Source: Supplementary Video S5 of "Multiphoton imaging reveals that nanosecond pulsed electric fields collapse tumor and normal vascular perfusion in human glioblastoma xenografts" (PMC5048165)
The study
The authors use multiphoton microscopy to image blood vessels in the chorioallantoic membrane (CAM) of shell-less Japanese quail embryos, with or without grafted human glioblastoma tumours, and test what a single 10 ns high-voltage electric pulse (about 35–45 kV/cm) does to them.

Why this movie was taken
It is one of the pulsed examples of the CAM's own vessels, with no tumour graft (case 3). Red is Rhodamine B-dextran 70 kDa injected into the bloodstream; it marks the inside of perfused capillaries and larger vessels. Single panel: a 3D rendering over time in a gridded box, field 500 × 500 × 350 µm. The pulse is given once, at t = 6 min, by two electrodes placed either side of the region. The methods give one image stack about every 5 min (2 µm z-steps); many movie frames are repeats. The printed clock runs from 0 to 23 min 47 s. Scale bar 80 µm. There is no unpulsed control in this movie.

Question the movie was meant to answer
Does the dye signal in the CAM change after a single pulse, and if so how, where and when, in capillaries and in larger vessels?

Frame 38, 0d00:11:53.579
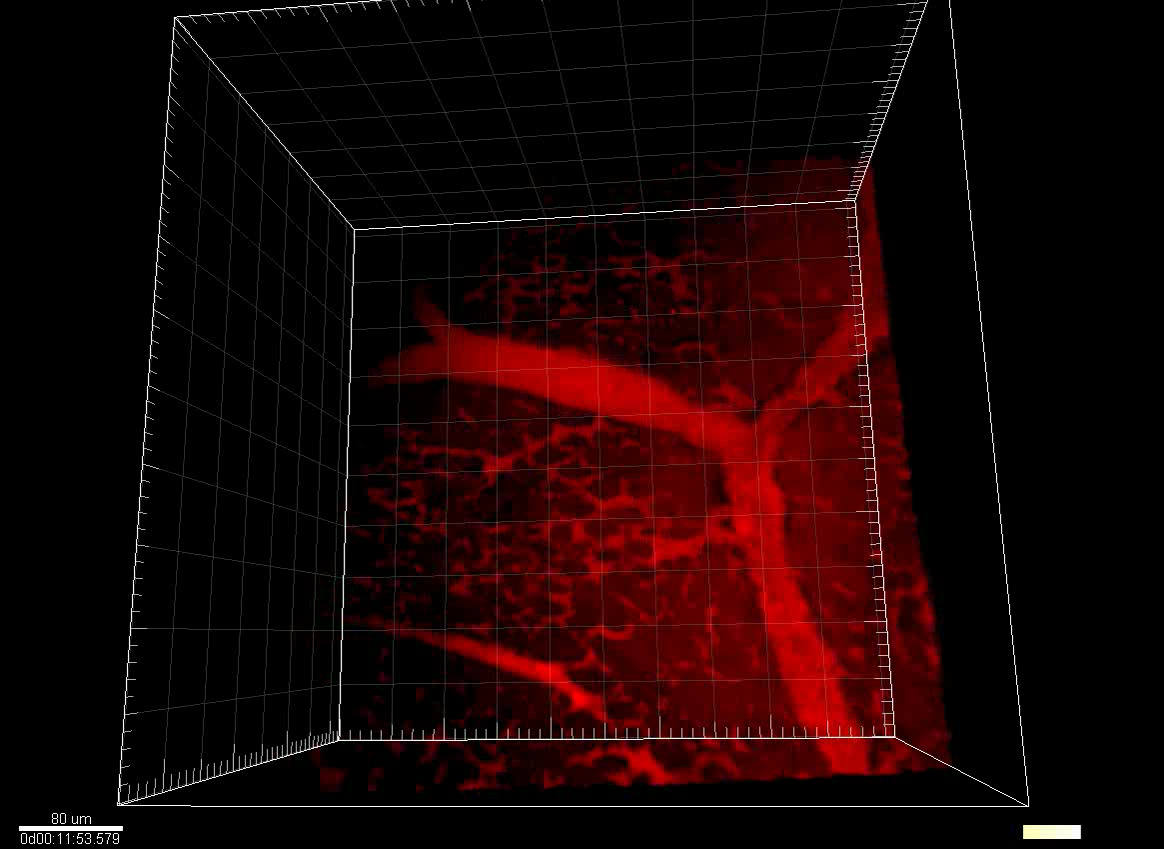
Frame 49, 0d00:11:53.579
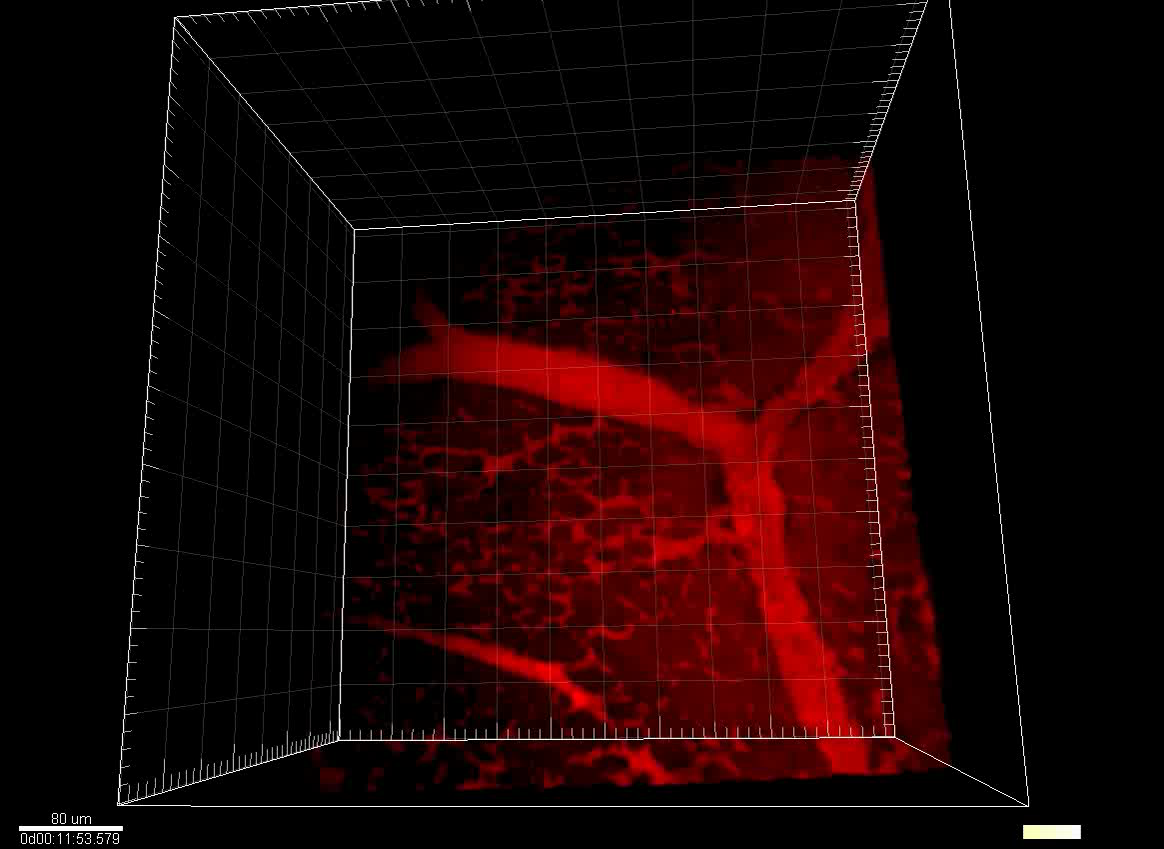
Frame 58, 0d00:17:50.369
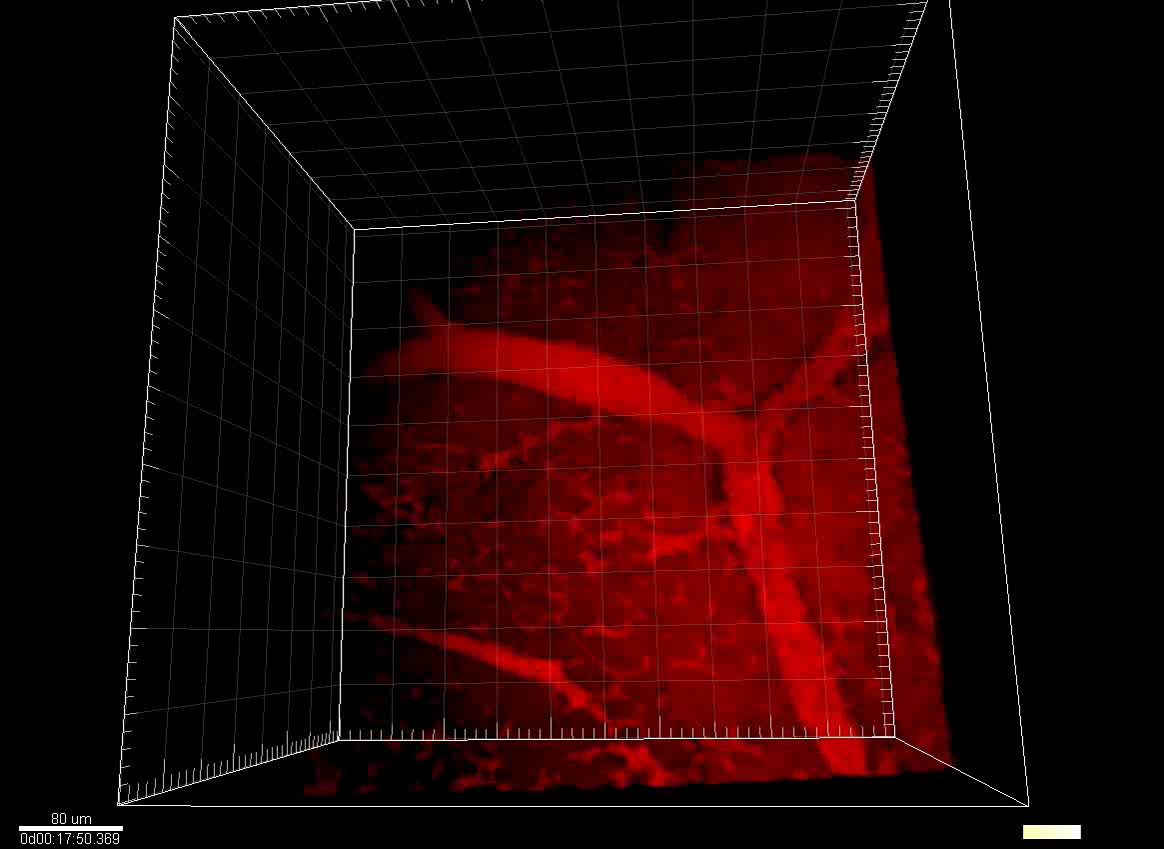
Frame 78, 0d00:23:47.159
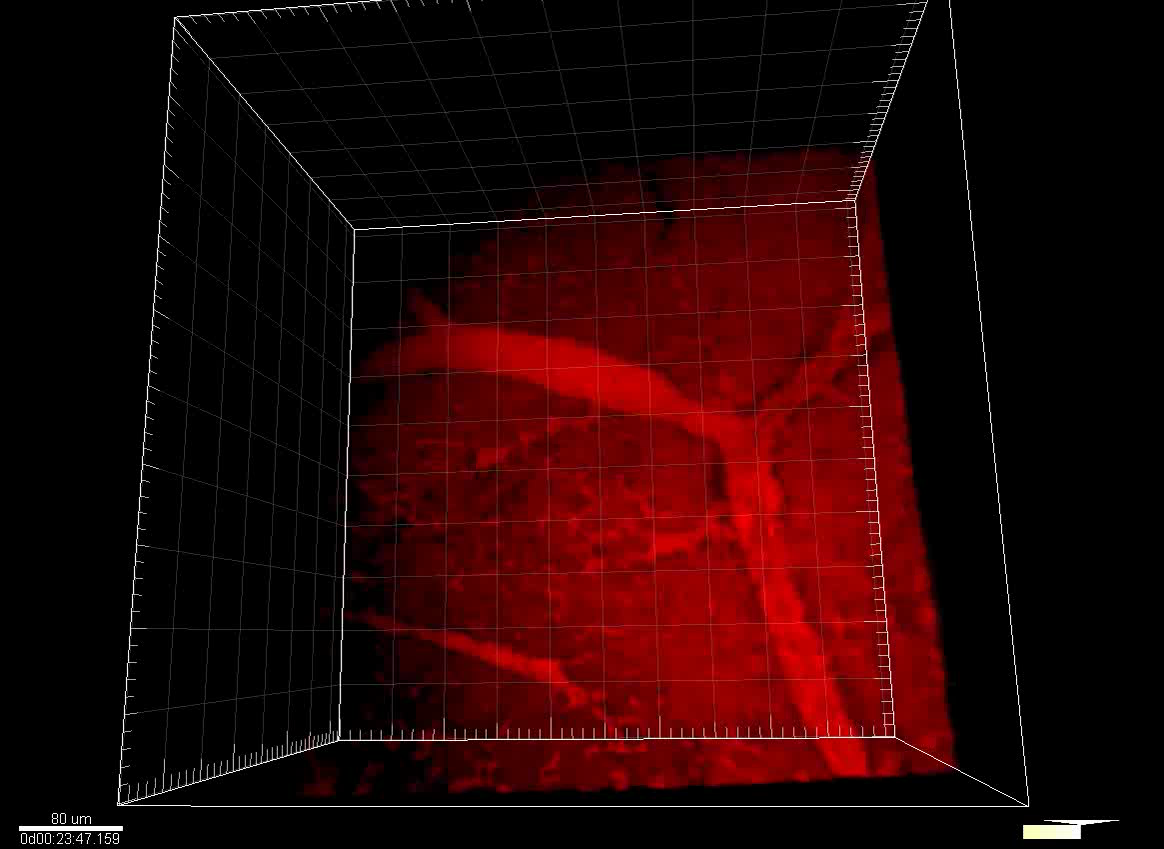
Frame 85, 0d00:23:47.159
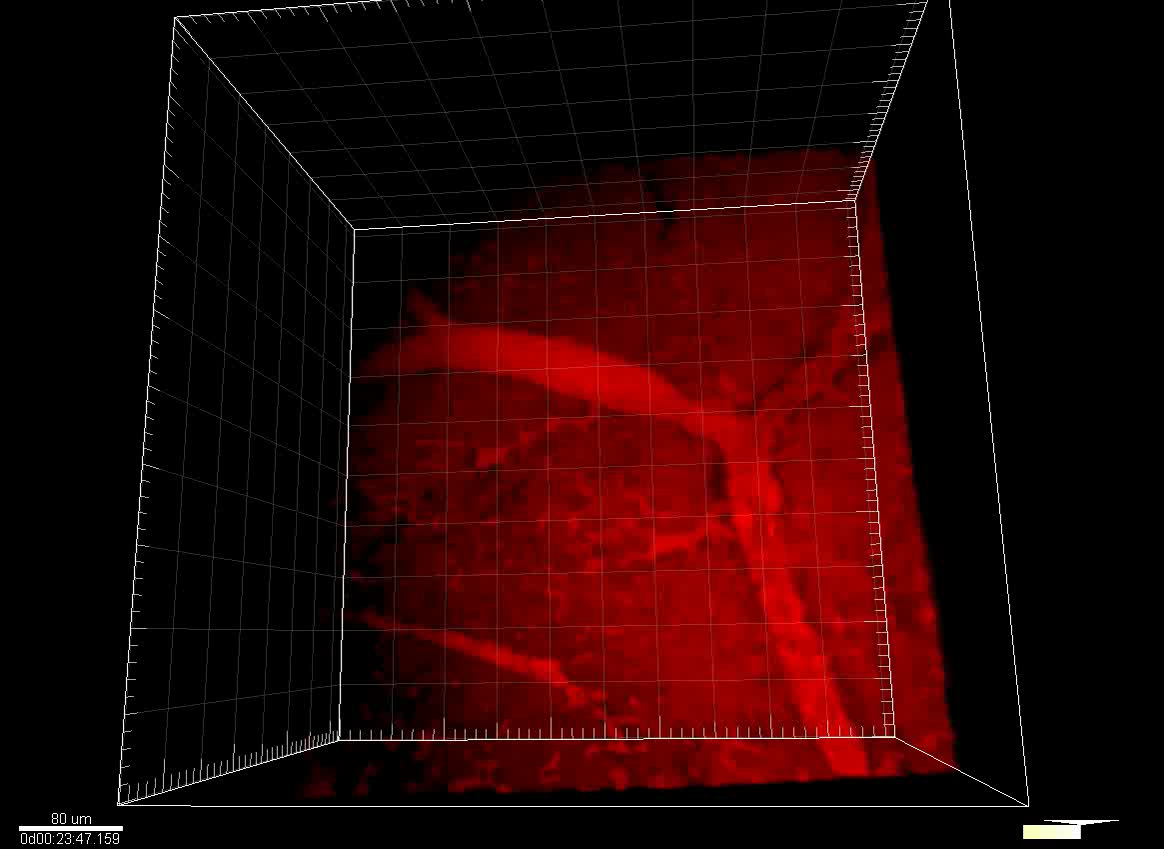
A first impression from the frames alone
Dark sleeve separates the narrowed lumens from the leaked dextran, suggesting that capillaries rather than the large vessels are the main leak. Seen: as haze fills the tissue, discontinuous dark margins stay against the right branch and upper trunk, the segments that narrowed. The left branch, which kept its calibre, lacks a comparable sleeve. Known: dextran leaking straight through a wall should be densest right beside it. Inference: these segments are probably not the main source. Dextran more likely leaves the surrounding capillaries and is kept out of a contracted wall, perivascular sheath or red-cell rim. This would identify the leaking vessel class, which the background does not.

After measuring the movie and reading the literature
Dark rim around narrowed vessels amid leaked dye
In one pulsed quail membrane, leaked dye leaves a dark rim on both sides of two of three narrowed vessel segments and not along the one that narrowed least; the rim may be the contracted wall, but it does not reveal which vessels leaked.

Which vessels leaked cannot be decided from this movie. That would need raw slices, wall and red-cell labels, and imaging in the first minute; none is available, and the stacks are six minutes apart.

The dark rim is real in the pixels. In the last stack the right branch's margins are at 0.76 of the surrounding haze on both sides, with about 90% of positions below 0.9; the upper trunk gives 0.84 and 0.63. Random rays give 0.95, with 34% below 0.9. The rim is two-sided in two of three strongly narrowed segments, mainly one-sided in the third, and absent along the left branch (1.00 and 0.93), which narrowed least. At matched haze the right branch has it and the left does not. It can be seen, undescribed, in Figure 5n-o. In S7, the only other testable movie opened, margins are dark on both sides in three of five positions at the end.

Some measurements do not fit neatly. The lower trunk lost more lumen than the upper trunk but has the weaker rim. A coarser profile gave shallower dips and made the lower trunk the deepest. In S7 only one of five positions had a two-sided rim at the preceding time point, although the vessel was narrow and haze was present. There is just one comparison branch.

The most likely cause is a contracted, thickened wall holding little dye, seen in negative. The rim's outer diameter, about 70-100% of the pre-pulse lumen, fits this but fits a red-cell layer equally. A capillary-free patch present before the rim contributes beside the upper trunk. The cause is inferred, at about 0.55.

The first reader argued that the rim points to capillaries as the main leak. Haze forms a broad plateau around the trunk and falls further away: left of it, 128, 144, 130 and 71 grey levels at 45, 70-90, 140 and 300 px in the last stack. It is not highest at the left wall, which is compatible with capillary leak, but it is centred on the trunk region, as in the authors' outline. A dye-poor wall can still pass dye. Neither source is excluded.

The paper reports narrowing, capillary collapse and leakage, not the rim. The nearest other paper I opened, PMC3464392, already links constriction, dextran leak, narrowed lumens and stacked erythrocytes after electric pulses. What remains new is a small visual detail in two embryos. Two likely relevant papers, PMC3608732 and PMC6010477, were not opened.

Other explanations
Causes of the rim:
1. Red-cell or plugged rim inside a vessel whose outer calibre changed less (about 0.2). For: the rim lies within or near the former lumen calibre; stacked erythrocytes are reported after electroporation of mouse skin. Against: no direct evidence here. Not excluded.
2. Perivascular gap left by a shrinking vessel (about 0.1). For: follows narrowing. Against: an open gap should fill with 70 kDa dextran, yet the right-branch rim deepens from f45 to f95.
3. Pre-existing capillary-free zone (about 0.1 as main cause). For: a dark capillary-free loop lies left of the upper trunk at f10 and f30 and may explain much of the deep patch there (0.63). Against: no such strip was evident along the right branch at f30.
4. Rendering, filtering or codec artefact (about 0.05). For: late frames are blocky; Methods apply background correction and median filtering. Against: the brighter left branch lacks it in the same frames; Fig 5n-o shows it.

Leak source, separate question: capillaries mainly, large vessels mainly, or both. Not separable with stacks 6 min apart.

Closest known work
PMC5048165 (source, opened): same experiment; reports narrowing and leakage and shows the rim without describing it.

PMC3464392 (nearest other paper; opened, keyword passages): mouse skin after longer electroporation pulses. Same: arterioles (about 70%) and venules (about 30%) constrict and dextran leaks; histology shows narrowed lumens, rounded endothelium and stacked erythrocytes. Differs: pulse type, tissue, and no dye-poor rim in the passages read.

PMC4368817 (opened, keyword passages): models dextran leak after electroporation; masked out larger vessels because they constrict and their permeability is size-dependent.

PMC3608732 and PMC6010477 (seen in search a check, NOT opened): single-vessel intravital studies that may compare leak by vessel; unread leads.

Left as new: only the dye-poor rim seen in the live negative image around narrowed CAM vessels in two embryos.

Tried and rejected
- Coarse whole-segment profiles: shallower dips and poor centring on the bent trunk; reported above rather than discarded.
- S7 pre-pulse rows in a check failed (lumen 0-6 px at f12; axis missed the vessel); pre-pulse S7 width taken from profiles in a check (roughly 80 px).
- The a check outer-diameter routine also returns values before haze (for example left f30 77 and 91 px) from capillary background, so it is meaningful only after haze develops.
- Direct overlay of the pre-pulse contour: tissue had shifted by tens of pixels, so diameters were compared instead.
- Dim-haze explanation: not supported at matched haze.
- S3 as a negative control: unusable.
- My earlier wording that haze is brightest right beside the trunk was too strong; it is a broad plateau.
- Searches found no direct match for a dye-excluding rim.

